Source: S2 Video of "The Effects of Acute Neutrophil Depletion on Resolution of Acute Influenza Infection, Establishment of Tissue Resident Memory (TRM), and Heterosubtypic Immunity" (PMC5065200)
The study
The authors deplete neutrophils from C57BL/6 mice with anti-Ly6G antibody (clone 1A8) around the time of influenza infection, and follow CD8+ T cells through the acute, resolution and memory phases.

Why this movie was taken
It is the neutrophil-depleted half of a pair (S1 Video is a control mouse). GFP+ OT-1 CD8+ T cells (green; GFP under a β-actin promoter; T cell receptor specific for an ovalbumin peptide) were transferred one day before infection with HK-X31 influenza carrying that peptide. The trachea of the living, anaesthetised mouse was imaged by multiphoton microscopy on day 9 post-infection. Only the transferred T cells are labelled. Single panel, extended-focus view of a volume, 25x objective, 256 pixel resolution. The printed clock runs from 0 to about 40 min 23 s; about 48 distinct frames suggest roughly 50 s per frame (inferred). Scale bar 100 µm; a time colour bar is at lower right.

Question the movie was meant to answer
What do virus-specific CD8+ T cells look like, and how do they move, in the trachea of a neutrophil-depleted mouse at day 9?

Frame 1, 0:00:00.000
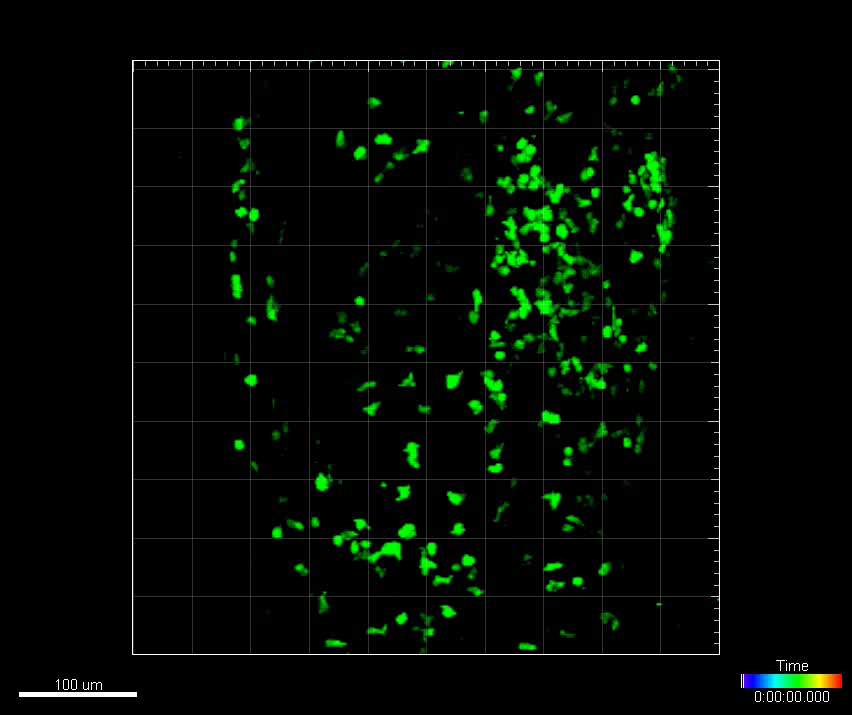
The tracheal wall of a flu-infected mouse is holding many virus-specific effector CD8+ T cells on day 9, even though its neutrophils were targeted for depletion. In this kind of infection, dendritic cells carry antigen to draining lymph nodes, where OT-1 cells divide and arm themselves. They then leave the blood in the inflamed airway and crawl through lamina propria and epithelium, checking cells for peptide on MHC class I and killing those that present it. By day 9 virus is usually falling or nearly cleared, and some effectors may go on to become resident memory cells. Earlier work showed neutrophils leaving CXCL12-rich trails that guide CD8+ T cells in the trachea, so the movie asks how these cells move without that help.

The GFP+ cells, mostly about 10 µm across, are distributed unevenly: one region is crowded with touching cells, while others hold scattered individuals and one margin carries a narrow file. Cartilage rings, vessels or local antigen and chemokine could produce this pattern, but none is labelled. Rounded cells sit among elongated, angular ones, suggesting a mix of arrested and crawling cells, though a single frame cannot show motility. Arrival in the tissue clearly did not fail, but judging its efficiency needs the control.

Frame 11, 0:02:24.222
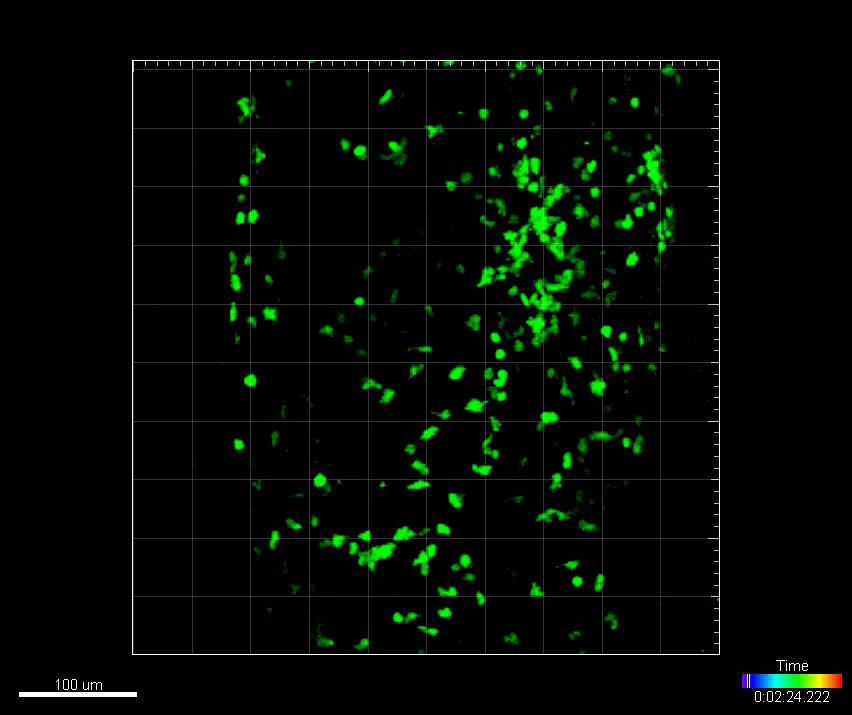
Many CD8+ T cells are actively crawling through the tracheal wall while others nearby hold their place. Several rounded cells, including two in the marginal file, barely shift in 2.4 minutes, so the displacement of other cells is not simply the tissue moving. One cell above the sparse central region can be tentatively followed for about 15–20 µm, roughly 7 µm/min, within the range reported for effector T cells in inflamed tissue. Neighbouring cells switch between compact and stretched, angular shapes, as expected of amoeboid crawling driven by actin at the front and myosin contraction at the rear.

The crowded region persists, but its members rearrange into different touching chains, so individual identities are uncertain there. The cells show no shared direction, which fits local searching better than mass migration. The stationary cells may be engaging peptide–MHC, strongly adherent or simply pausing. Motility is therefore not abolished after anti-Ly6G treatment, though subtler losses of speed or guidance would need the control.

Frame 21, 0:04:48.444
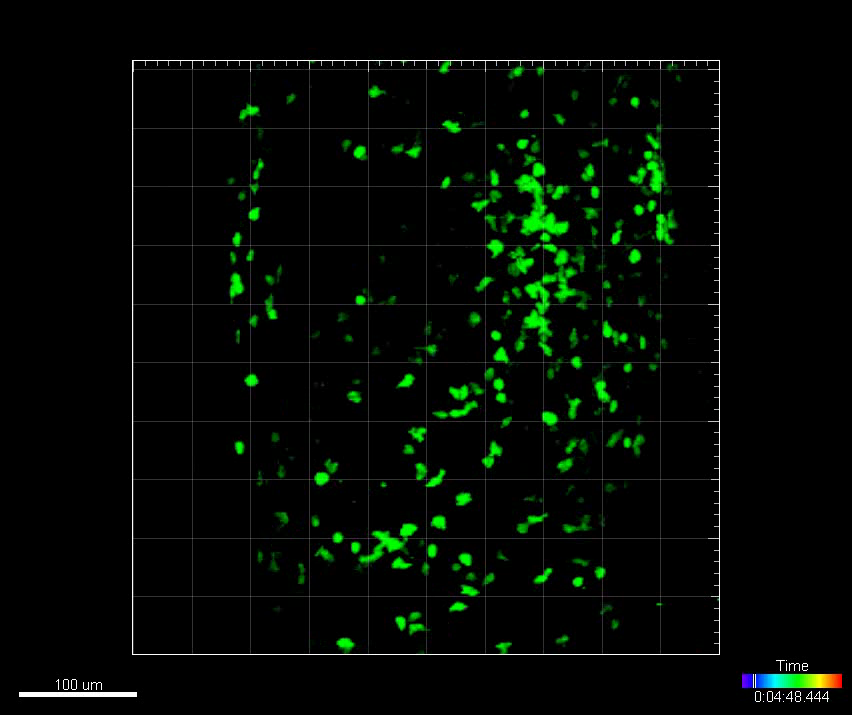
The CD8+ T cells keep searching individually, each on its own course. Below the sparse central region, two neighbouring cells crawl apart: one advances steadily about 20 µm toward the crowded side, while the other travels about 18 µm the opposite way. At roughly 7–9 µm/min this supports the earlier speed estimate, and the opposing tracks rule out tissue drift. In the marginal file, one cell of a touching pair moves about 18 µm along the file while its partner stays put, so shared surroundings do not impose the same behaviour.

Two isolated rounded cells in that file have now held position for nearly five minutes, making a brief pause less likely. T cell receptor engagement can deliver a stop signal, but strong integrin adhesion or poor cell health would look the same. Elsewhere, two cells come together into one long profile, probably touching end to end, although projection could overlap cells at different depths. The crowded region keeps reshuffling without dispersing, consistent with local retention.

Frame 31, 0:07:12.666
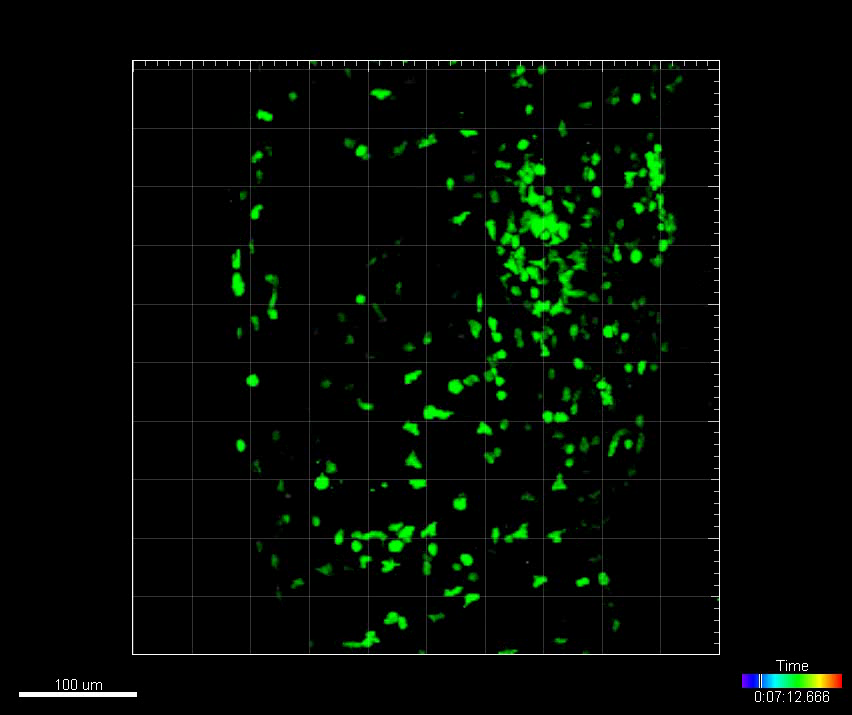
The CD8+ T cells keep switching between crawling and holding position, and many of their contacts are short-lived. Beside the crowded region, an irregular, spread cell rounds up almost in place, probably pulling in its protrusions as it pauses; whether it has met antigen cannot be read from GFP. Just below it, the long profile I called two touching cells draws in its rear end and shortens from about 37 to 25 µm, becoming broad in front and narrow behind. One stretched cell contracting its rear is therefore as plausible as a pair.

In the marginal file, a cell appears to crawl about 15–18 µm to a stationary neighbour, while the two isolated round cells have now held for over seven minutes, as has one in the sparse centre. Below that centre, a branched cluster loosens into a chain, suggesting that its contacts are loose and temporary. The main crowd reshuffles but stays together.

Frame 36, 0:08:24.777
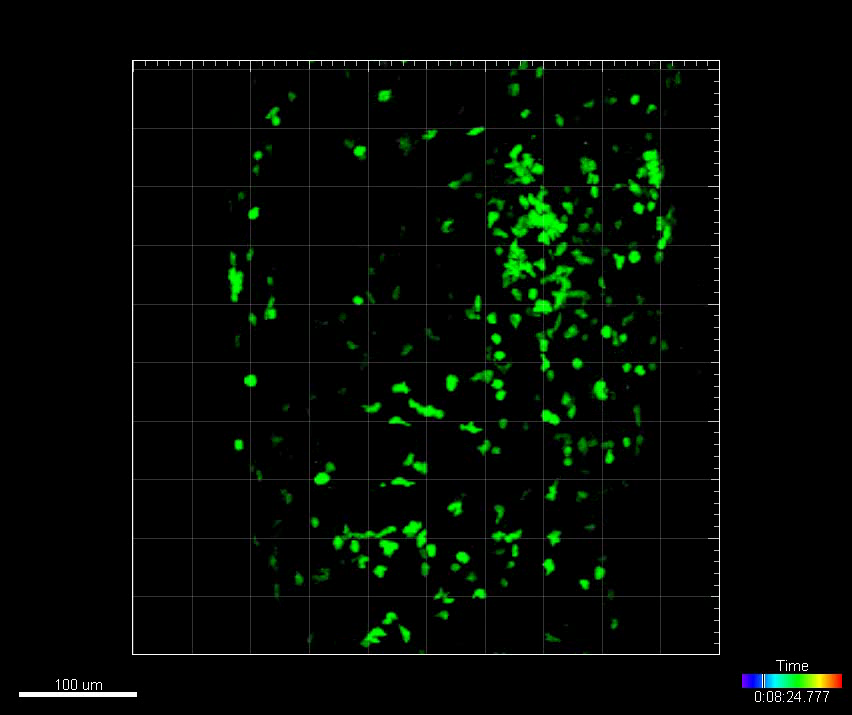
The CD8+ T cells below the sparse centre are in an active crawling phase. Four neighbours there extend or move the same way, toward the marginal file, covering about 11–14 µm in 72 s (roughly 9–12 µm/min), and several flatten into long profiles as they go. Another cell beside them shifts slightly the opposite way and nearby rounded cells barely move, so drift does not explain it. They may be following a shared fibre or local chemokine, but one interval cannot separate guidance from chance.

The long profile that had drawn in its rear now pushes its broad end forward about 13 µm and re-lengthens to about 35 µm while its rear keeps advancing. That extend-and-contract cycle favours one crawling cell over a pair, though not decisively.

Stopping is also changeable: a round cell farther below becomes lobed, probably resuming protrusion. The file's two isolated round cells still hold, now beyond eight minutes, and the crowd rearranges into looser clumps without dispersing.

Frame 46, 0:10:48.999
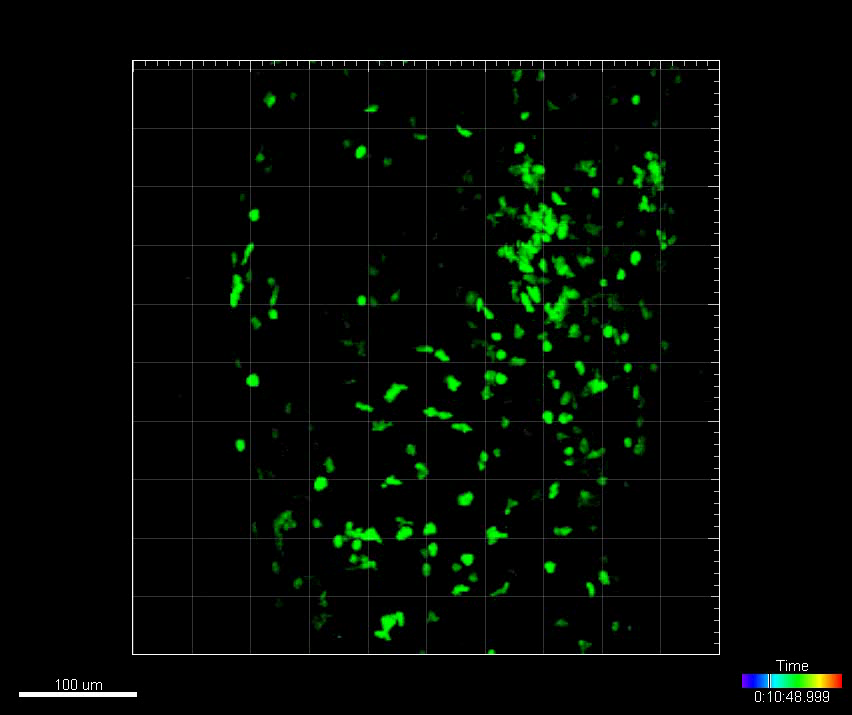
The CD8+ T cells keep making and breaking contacts, and the shared run toward the marginal file is fading. Of the four neighbours below the sparse centre, one still covers about 15 µm that way in 2.4 minutes, but the others manage only about 5–7 µm. Two of them touch end to end midway, then part. Just above, two cells crawl about 15–19 µm on converging paths, with a component toward the crowded side, so any guidance is probably local and brief.

The long profile I favoured as one crawling cell opens a clear gap partway through and then closes up again, so it is more likely two cells. Nearer the crowd, an elongated profile resolves into two rounded cells of similar size. They are probably separating neighbours, though division is possible without a nuclear label.

At the lower edge, three cells pull together into one compact cluster, perhaps around a shared target, which is unlabelled. The file's isolated round cells have now held for nearly eleven minutes, and the main crowd persists.

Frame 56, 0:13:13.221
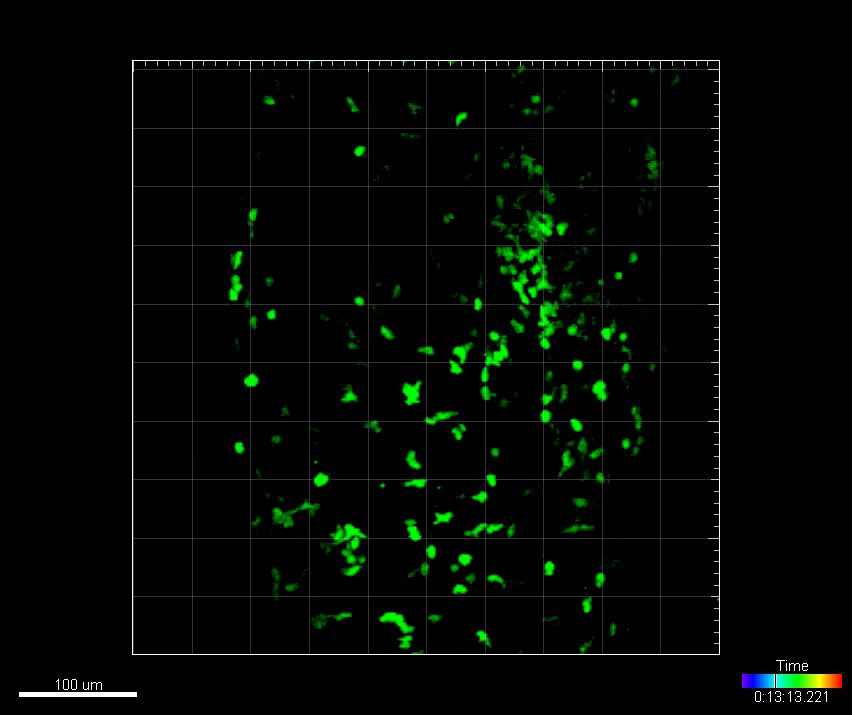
The CD8+ T cells are still crawling and trading contacts, but the apparent thinning of the main crowd is probably not dispersal. Within 2.4 minutes the crowd loses about a third of its signal and the adjacent outer side about two thirds, the marginal file dims with them, and no outward stream appears. This suggests that the upper part of the wall moved in depth. Cells in the lower half and several rounded cells elsewhere stay bright and in place, so sideways drift is small.

Below the sparse centre, one elongated body advances about 15 µm toward the crowd (roughly 6 µm/min) and becomes multi-lobed. At about 230 µm² it covers roughly three times the area of a typical cell here, so it is more likely two or more touching cells than one cell extending competing protrusions. Just above, the cells on converging paths appear to meet and remain close.

At the lower edge, the compact cluster unfolds into an arc about 35 µm long, weakening my suggestion of a shared target. In the file, a rounded cell narrows and extends a thin tail, perhaps resuming movement, while the two isolated round cells have held beyond thirteen minutes.

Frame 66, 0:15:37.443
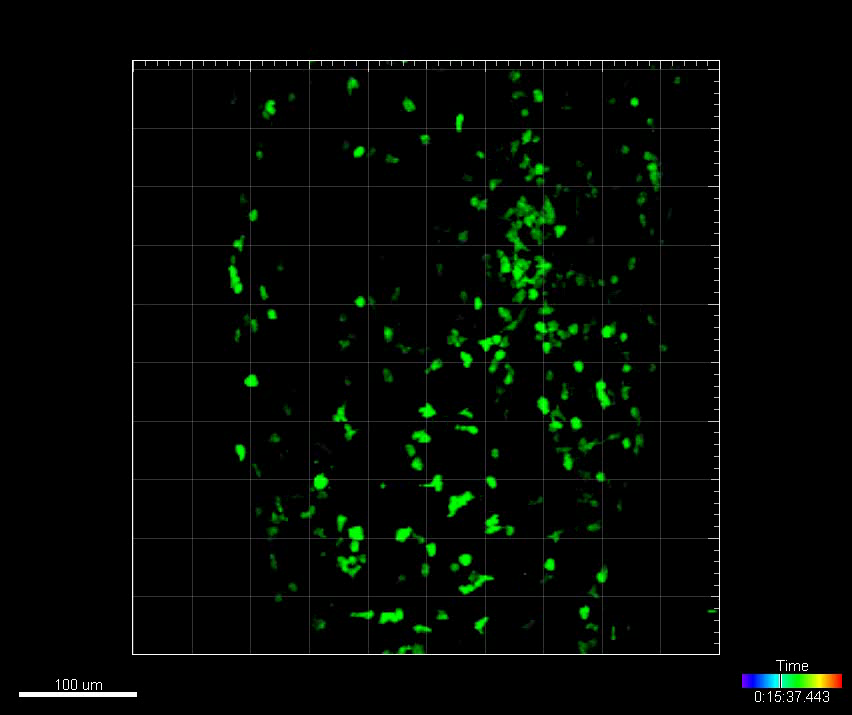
The CD8+ T cells keep crawling, and several of their tight contacts now come apart, showing that touching does not commit them to lasting clusters. Between the sparse centre and the crowd, the large multi-lobed body opens within 72 s into two bodies of similar size, which end about 40 µm apart. It therefore held at least two cells, either a touching pair or, less likely, a dividing cell, since no nuclear label tells them apart. Farther below, another lobed cell advances about 19 µm toward the crowd (roughly 8 µm/min). It probably meets a neighbour there, forming one long profile. At the lower edge, the arc also separates into smaller bodies.

Cells along the crowd's upper part and outer side brighten together slightly, supporting my view that tissue depth, not dispersal, caused the thinning.

In the file, the cell I thought might be restarting has withdrawn its tail in place. The upper isolated cell still holds beyond fifteen minutes. The lower one stretches from about 11 to 15 µm and its centre shifts about 4 µm along the file, suggesting that it is alive and only loosely held.

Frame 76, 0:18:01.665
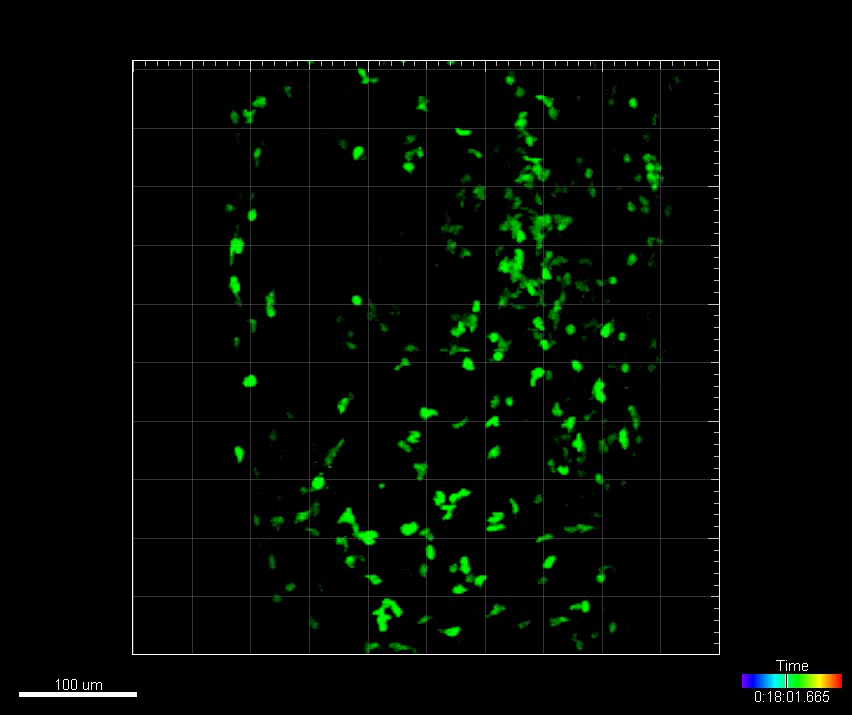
The CD8+ T cells continue fast, individual crawling, and contacts form and dissolve within a couple of minutes. The long profile below the sparse centre is joined by a nearby cell within 72 s. The branched mass then opens into two or three bodies, supporting my view that several cells had met. Higher up, near the crowd's lower end, a cell advances about 22 µm toward the crowd (roughly 9 µm/min), with a broad front and narrow tail partway, consistent with actin pushing ahead while myosin retracts the rear.

At the lower edge, two cells meet and then fold into a hooked shape. Just above, a loose group extends a thin, curved process, and a rounded body later appears at its tip, probably one cell squeezing out.

One touching cell in the file leaves its partner and crawls about 20 µm along it to another neighbour. The upper isolated cell still holds beyond eighteen minutes, while the lower one rocks about 5 µm along the file, rounding up and stretching again without leaving. Long arrest, tethered movement and rapid migration therefore coexist there.

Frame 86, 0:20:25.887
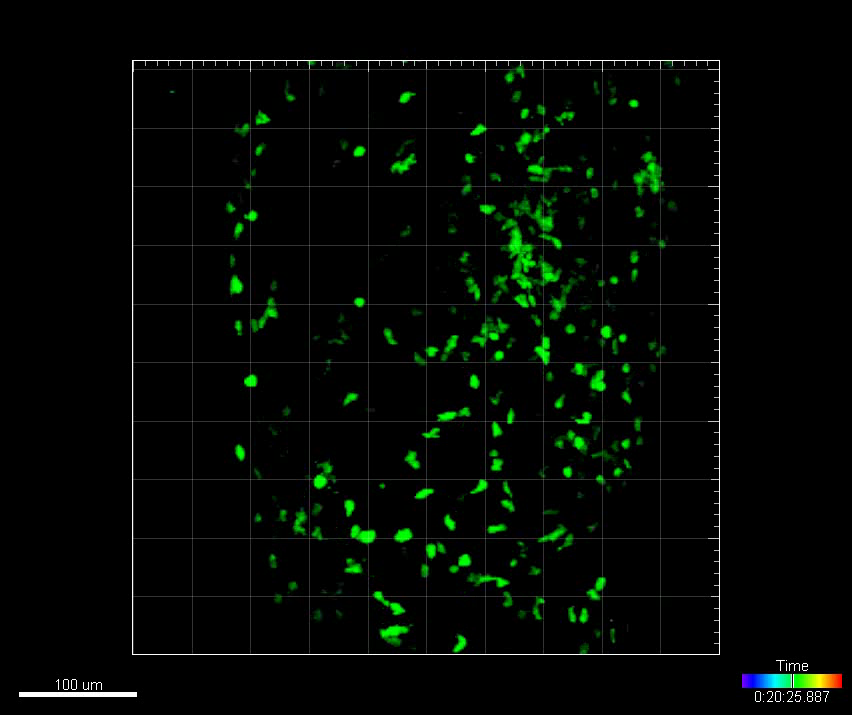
The CD8+ T cells keep crawling independently, and another round of clusters comes apart. Below the sparse centre, the branched mass resolves into three bodies within 72 s, so it most likely held at least three cells. Two then move in opposite directions, about 15 µm each, ending nearly 50 µm apart, while the third lags behind. Meeting therefore left them neither arrested nor on a common course. Just above, a cell advances about 17 µm toward the crowd (roughly 7 µm/min), stretches and reaches a neighbour. At the lower edge, the hooked group opens into two elongated bodies, consistent with two cells having met briefly.

In the file, the touching group comes apart in both directions: one body moves about 15 µm up the file, while another drops about 13 µm back down it, opposite to the earlier 20 µm run. This favours two-way movement along a shared structure over a steady one-way cue. The upper isolated file cell and the round cell in the sparse centre still hold beyond twenty minutes, the lower file cell again rocks about 6 µm and returns, and the main crowd reshuffles without dispersing.

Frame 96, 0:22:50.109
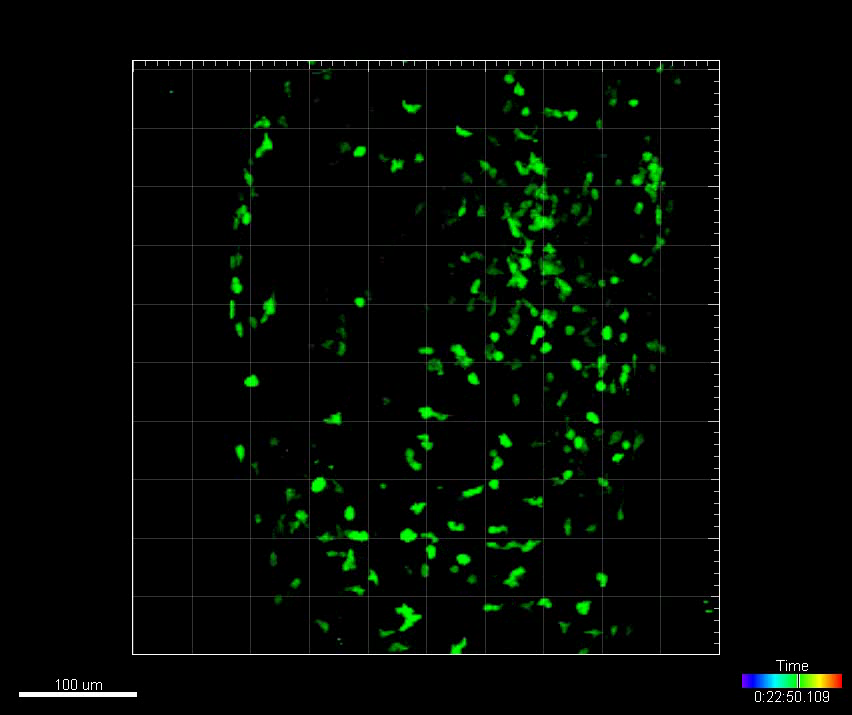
The CD8+ T cells keep alternating between solitary crawling and brief meetings, with the most active ones now heading toward the marginal file. In the sparse region, one cell travels about 23 µm that way (roughly 9 µm/min). Farther below, another profile advances about 18 µm, with a broad leading body and a thin trailing end, as expected when myosin pulls in the rear, although a touching neighbour could form that tail. Closer to the lower edge, an elongated profile also heads that way and joins a body ahead, forming a strand about 40 µm long. Nearby rounded cells stay put, so drift is unlikely; whether fibres or chemokine align these runs is unknown.

The two elongated bodies at the lower edge draw together into one branched mass, probably meeting again. The main crowd loosens into smaller groups, but cells along both margins brighten at the same time, so a depth shift may contribute.

The upper isolated file cell and the round central cell have held beyond 22 minutes. The lower file cell slides to about 11 µm from its first position, narrowing as it goes, then comes halfway back, so it behaves as if tethered rather than fixed.

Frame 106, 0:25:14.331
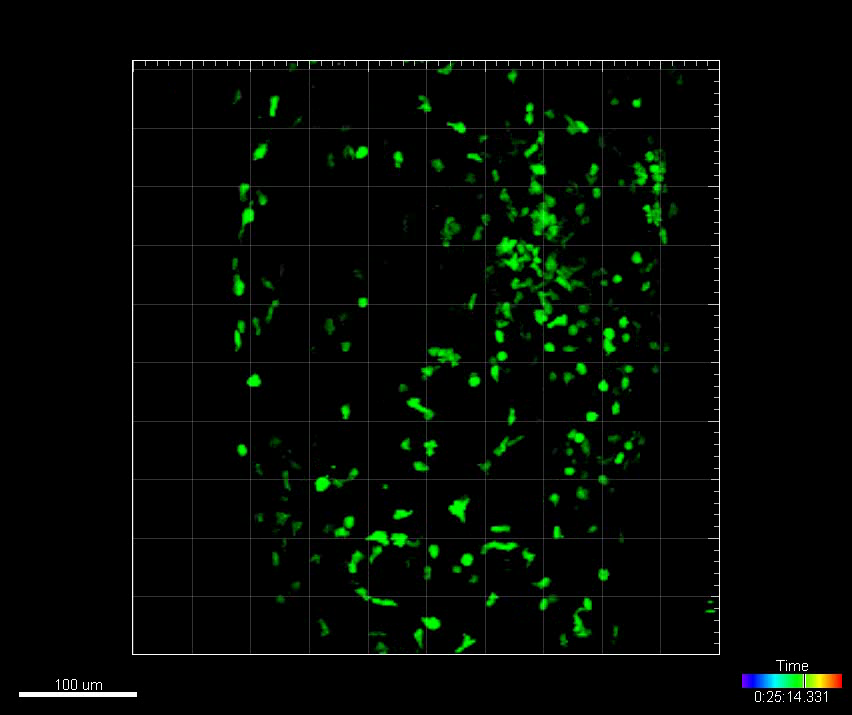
The CD8+ T cells keep reversing course and re-pairing, so the run toward the marginal file does not last. In the sparse region, what is probably the cell that covered 23 µm that way now turns back about 11 µm toward the crowd. This weakens a steady directional cue and fits local searching.

Between there and the lower edge, two elongated cells about 30 µm apart approach each other and end as one compact, lobed body, probably in contact. The draw may be a shared target or local chemokine, but chance is possible. The 40 µm strand briefly joins other bodies into a hook; the hook then opens while much of the strand remains, so several cells take part. At the lower edge, the branched mass separates again into two bodies that end about 40 µm apart, one stretched thin beside a neighbour, so even repeated contact does not hold them.

The main crowd packs into tighter clumps without emptying. The upper isolated file cell and the round central cell have held beyond 25 minutes, and the lower file cell settles within about 2 µm for this interval.

